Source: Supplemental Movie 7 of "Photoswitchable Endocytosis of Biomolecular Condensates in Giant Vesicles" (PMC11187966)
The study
The authors work in a cell-free system. They put giant unilamellar vesicles (GUVs), cell-sized lipid bilayer compartments, in contact with droplets (condensates) of the soybean protein glycinin formed at 150 mM NaCl. The membrane is an equimolar mix of the ordinary lipid POPC and azo-PC, a lipid that switches between trans and cis forms when illuminated. They test what light does to the contact between membrane and condensate.

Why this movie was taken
It is one of several example recordings of a vesicle-condensate pair exposed to UV light (365 nm LED). Green is the membrane (0.1 mol% Atto-647N-DOPE); magenta is the condensate (dye sulforhodamine B, 10 µM). It is a single-panel confocal view in both colours. The label "UV light" at the top marks the irradiation period; frames without it are before UV. The printed clock runs from 00:00 to 00:23 (min:s), over 19 frames. Scale bar 5 µm.

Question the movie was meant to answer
Does UV light alter the shape of the vesicle, the condensate or the contact between them, and if so how and how fast?

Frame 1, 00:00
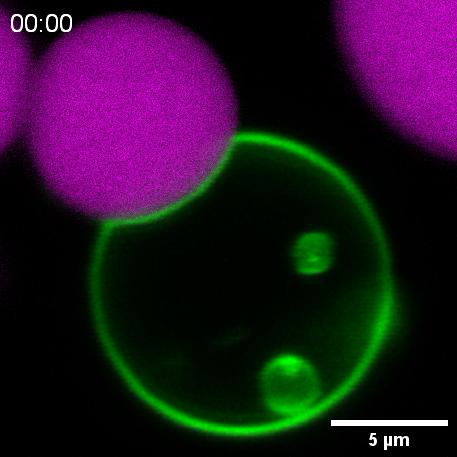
This is a two-part soft-matter model of how cell membranes meet protein droplets. A GUV of POPC and azo-PC, about 12.5 µm across, encloses an aqueous lumen and touches a glycinin condensate about 8.6 µm across, a liquid droplet concentrated by phase separation. Adhesion favours spreading of membrane over protein, while membrane tension, bending stiffness and the condensate's interfacial tension set how far it goes.

Before UV, azo-PC should be mostly in its straight trans form. From other work, 365 nm light switches it to bent cis, which enlarges the area per lipid and softens the bilayer (PMC10625111). The test is whether that extra area lets the contact grow.

For now the pair is in partial wetting: the membrane follows the condensate along a little over a quarter of its outline, bowing into the vesicle, and turns sharply at both edges where membrane, condensate and outside solution meet. These kinks suggest that capillary forces pull on the membrane there. Most of the remaining GUV outline is smoothly round, so the bilayer is probably under some tension, and the condensate keeps its nearly spherical shape. A hazy membrane bulge sits on the flank away from the droplet and may be folded or attached membrane, a possible area reserve. Two smaller membrane bodies lie within the GUV outline, probably internal vesicles; whether they connect to the outer bilayer cannot be seen.

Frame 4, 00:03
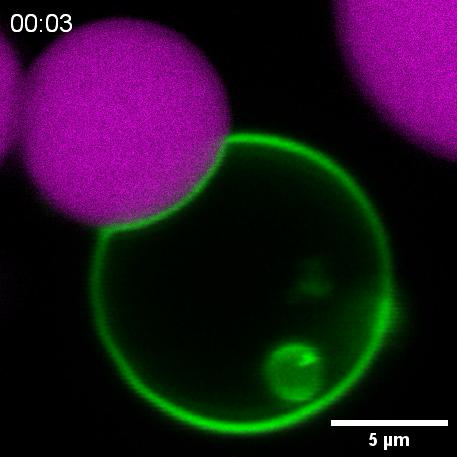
The membrane–condensate pair is holding its partial-wetting balance in the dark: UV is still off, and the contact shows no growth or retreat over these three seconds. The condensate shifts by a few tenths of a micrometre around the GUV, but the patch travels with it, its edges staying about 6.6 µm apart and its kinks still sharp. This fits a mechanical balance of adhesion, tension and interfacial forces, with the small shift probably thermal motion or drift. It is the baseline against which any UV response must be judged.

Inside the lumen, the small membrane bodies wander and turn within a second. The one nearer the middle fades, most likely by leaving the focal plane, while bright membrane inside the larger one changes position, suggesting nested bilayer. Such mobility favours freely suspended internal vesicles, making them a less likely area reserve for the outer membrane, although thin, unresolved tethers remain possible.

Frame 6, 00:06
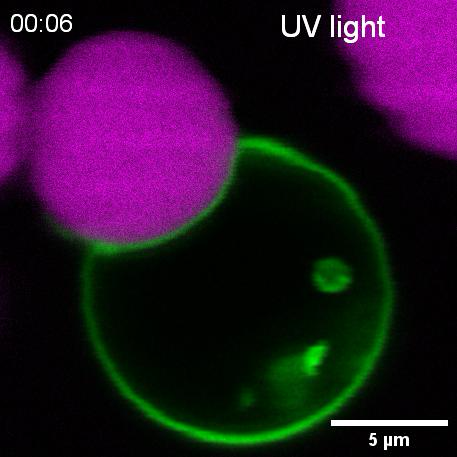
Switching on UV knocks the pair off balance within about a second, and the membrane jumps outward over the condensate. In the 00:05 image the contact, which the line-by-line scan passes first, still covers about 100° of the droplet's outline; only the part of the GUV scanned later is wavy and pinched. Those pinches record the vesicle moving or changing shape during the scan, not stable constrictions. By 00:06 the GUV is nearly round again, but its free side beside the contact undulates, as expected if the bilayer has gained slack area and lost tension.

The wetted arc now covers about 133°, its edges about 8.1 µm apart instead of 6.6, counting faint membrane that continues beyond one kink along the protein surface. The condensate sits about 0.6 µm deeper with its size little changed, so adhesion is probably spending new area on wetting. Trans-to-cis switching is the likely source, though isomers are not imaged; GUVs with less azo-PC respond to UV in about half a second (PMC10625111). The outer membrane dims by about a fifth, which dilution of its dye in a larger membrane could contribute to. The bulge outside the flank also goes, so stored membrane may have been drawn in. The large neighbouring condensate's edge looks jagged, so flow or vibration may contribute. Internal vesicles remain, giving no sign that they fused to supply area.

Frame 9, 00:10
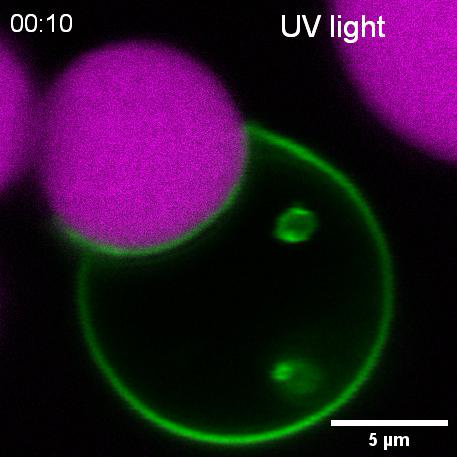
The membrane completes its spreading over the condensate within about four seconds of UV, and the contact has already levelled off. The wetted arc, faint rim included, grows from about 133° at 00:06 to 151° at 00:07 and 156° at 00:09, then is unchanged at 00:10. Membrane now lines about 43% of the condensate's outline, against 28% before UV, and the apparent angle between vesicle and droplet falls from about 109° to 83°, where 180° would be bare touching. The contact edge facing the large neighbouring condensate has climbed the droplet, with the free membrane beside it drawn into a taper. The droplet stays round and about 8.7 µm wide, so its interfacial tension probably resists flattening while the vesicle deforms.

The free side has lost its undulations and its section is about 4% wider. If both bodies are treated as spherical caps cut through their centres, membrane area is up roughly 13% at nearly constant volume, within the increase of up to 20% measured in azo-PC GUVs (PMC10625111). Adhesion has probably taken up this slack, perhaps restoring some tension. On the opposite edge the visible junction with the free membrane still lags behind the faint rim, which persists and may be contact line tilted out of the focal plane.

Both internal vesicles remain separate; one moves more than 2 µm through the lumen, further evidence that it is mobile and not feeding the outer bilayer.

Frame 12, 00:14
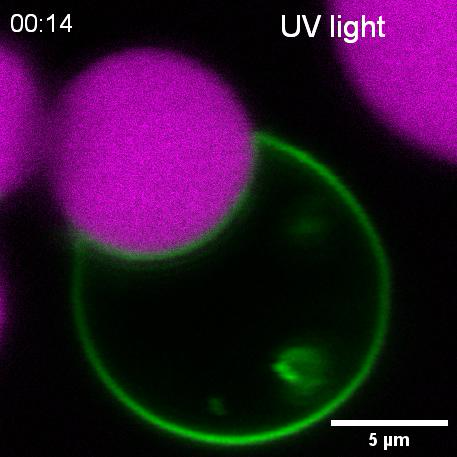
The condensate settles deeper into the vesicle although the wetted arc no longer grows. The membrane keeps covering 155–157° of the droplet's outline, its edges about 8.5 µm apart, almost the full droplet diameter. The droplet and GUV centres still draw about 0.4 µm closer, and on the edge away from the large neighbouring condensate the junction with the free membrane moves outward along the protein, close to the end of the faint rim, mostly by 00:11. The other edge holds its place on the droplet. This suggests that the faint rim belonged to the same contact, previously tilted or out of focus, rather than to a separate film. A fainter second line on the lumen side of the contact fits a tilted interface too, though one optical plane cannot settle this.

The late sinking is therefore probably the free membrane and a tilted contact readjusting, not much further wetting, unless the contact is growing out of plane. The condensate stays round. The smooth free membrane suggests that little visible slack remains from azo-PC switching and that a new balance is near.

The larger internal vesicle shows a closed outline, then a grazing section, while the other fades, as expected for bodies moving through focus. Neither visibly fuses with the outer membrane.

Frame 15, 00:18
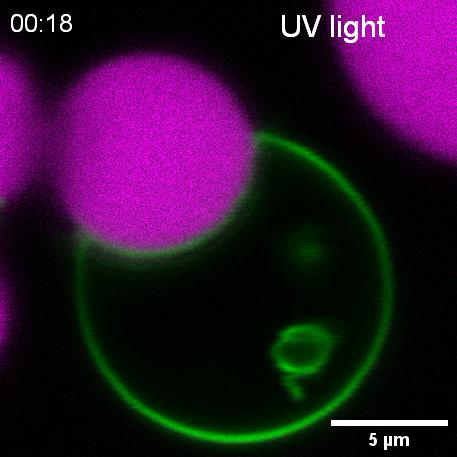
The membrane–condensate pair holds its new partial-wetting balance under UV. The wetted arc stays at 156–157° with its edges about 8.3 µm apart, the droplet sinks only about 0.1 µm further, and the free membrane remains smooth. Adhesion has probably used the area released by azo-PC switching until rising tension opposed further spreading; isomerization may also have reached its UV steady state. The droplet's cross-section narrows by about 0.2 µm, with blurring on its far side, while its dye signal does not fall, so slight tilt or focal drift is likelier than protein loss or compression.

The larger internal vesicle now shows a zigzag membrane tail about 1 µm long. A bright patch rode on its rim beforehand and a shorter spike stood out from it at 00:11, so the tail is probably that attached membrane turned into view; this weakens my earlier suggestion of nested bilayer. A small free membrane fragment was drifting nearby at 00:14 and could instead be passing beside the vesicle. UV-generated excess area could also feed such a protrusion, but one plane cannot distinguish these. The vesicle visibly remains separate from the outer membrane.

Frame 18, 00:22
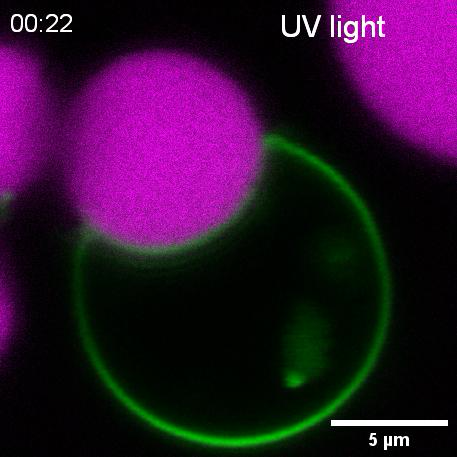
The pair keeps its new partial-wetting balance under UV. The membrane still covers about 155–159° of the droplet's outline, its edges about 8.2 µm apart, so further spreading is too small to distinguish from frame-to-frame variation. The condensate shifts almost 0.5 µm toward the contact edge facing the large neighbouring condensate and the contact travels with it, while the free membrane beside that edge straightens slightly. The neighbouring condensates on the droplet's other side move similarly, but the large one hardly does, so local flow or drift probably pushes the droplet. Staying wetted through this nudge suggests a mechanically stable adhesion zone, although full equilibrium cannot be claimed from four seconds.

The larger internal vesicle loses its visible tail within a second. A bright patch appears at the opposite pole, then near the original pole again as the body is cut at a grazing level. This favours attached membrane reorienting as the vesicle turns, or a passing fragment, over steady UV-driven growth of a protrusion. Neither internal vesicle visibly joins the outer bilayer.

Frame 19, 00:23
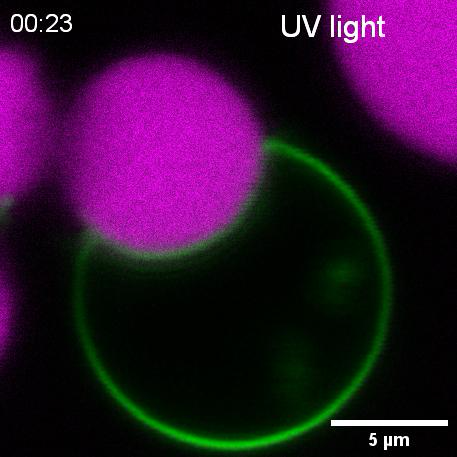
The membrane–condensate pair ends the movie in the same partial-wetting balance, with its contact edges still about 8.2 µm apart and the free membrane smooth. The droplet and vesicle shift by only 0.1–0.2 µm, no more than ordinary jitter. The larger internal vesicle dims and loses sight of its bright patch within a second, while the other moves about 1 µm. The outer membrane does not dim in the same step, so loss of focus is likelier than bleaching or fusion.

Overall, the vesicle responded within about a second of UV, and the wetted arc widened from about 100° to 156° of the droplet's outline in roughly four seconds before levelling off, while the condensate stayed nearly round and kept settling slightly inward. Azo-PC switching probably released membrane area that adhesion spent on wetting, until tension rose or isomerization reached its steady state. This movie includes no return to trans and no azo-free control, so it cannot test reversibility or exclude flow or heating as contributors; in other work, UV left the area of azo-free POPC vesicles unchanged (PMC10625111).

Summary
This cell-free pair balances membrane–protein adhesion, which favours spreading, against membrane tension, bending stiffness and condensate interfacial tension. From 00:00 to 00:03, before UV, the GUV held a stable partial-wetting contact covering about 100° of the glycinin droplet's outline, its edges about 6.6 µm apart. At 00:05, as UV began, the later-scanned part of the vesicle jolted while the contact was still unchanged. By 00:06 the free side undulated and the contact covered 133°; it reached 151° at 00:07 and 156° at 00:09, with edges about 8.5 µm apart, and then stopped growing. The free membrane smoothed again by 00:07. The droplet stayed nearly round and sank deeper, quickly at first, then slowly to the end.

From other work, UV converts azo-PC from trans to cis, enlarging and softening the bilayer, with a response in about half a second (PMC10625111). The sequence fits area release, a transient drop in tension, then adhesion spending the slack until tension rose or isomerization levelled off. Isomers, tension and adhesion were not measured here.

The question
UV onset was followed within about a second by a change in vesicle shape and contact. The wetted fraction of the droplet outline rose from 28% to 43% in about four seconds, then held; the apparent vesicle–droplet angle fell from about 109° to 83° by 00:10 and to the low seventies by the end. The condensate barely deformed. Comparing 00:03 with 00:06 and 00:09 shows the change, and 00:10 to 00:23 show the plateau.

The movie answers clearly whether, how and how fast this pair changed, but only partly whether azo-PC caused it. One pair in one plane, with motion at onset and no azo-free control, cannot exclude flow, heating or focal drift, nor show reversibility because UV stays on. Another recording from the study supports a light effect: its contact widens as quickly under UV and shrinks back under blue light. In other work, azo-free POPC vesicles showed no area change under UV (PMC10625111).

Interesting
The GUV's diameter grows about 4–5%, from 12.5 to 13.0–13.1 µm, nearly all within three seconds of UV. Treating both bodies as spherical caps, membrane area rises about 13% at nearly constant volume, so the droplet may displace lumen outward as area is added. I am moderately confident, since focus or tilt could shift the section. Fast z-stacks would give area and volume.

The outer membrane dims by about a quarter from 00:03 to 00:07. In the blue-light recording a similar, smaller dimming reverses, which argues against simple bleaching. Dye dilution by added area could explain part; a direct effect of light or lipid state on the dye is another possibility. Azo-free vesicles under the same light would separate these.

Before UV, a hazy membrane bulge sits on the GUV flank away from the droplet; by 00:06 it has gone. Haze inside the flank of another vesicle in the study also vanishes at UV onset. Attached membrane may have been drawn in, an area source besides new lipid area, or it left focus. Confidence is low; volume imaging would test it.

The larger internal vesicle carries a bright patch and shows a tail only at 00:18. This is probably attached membrane turning through focus, or a small drifting fragment passing it; a UV-driven protrusion is less likely.

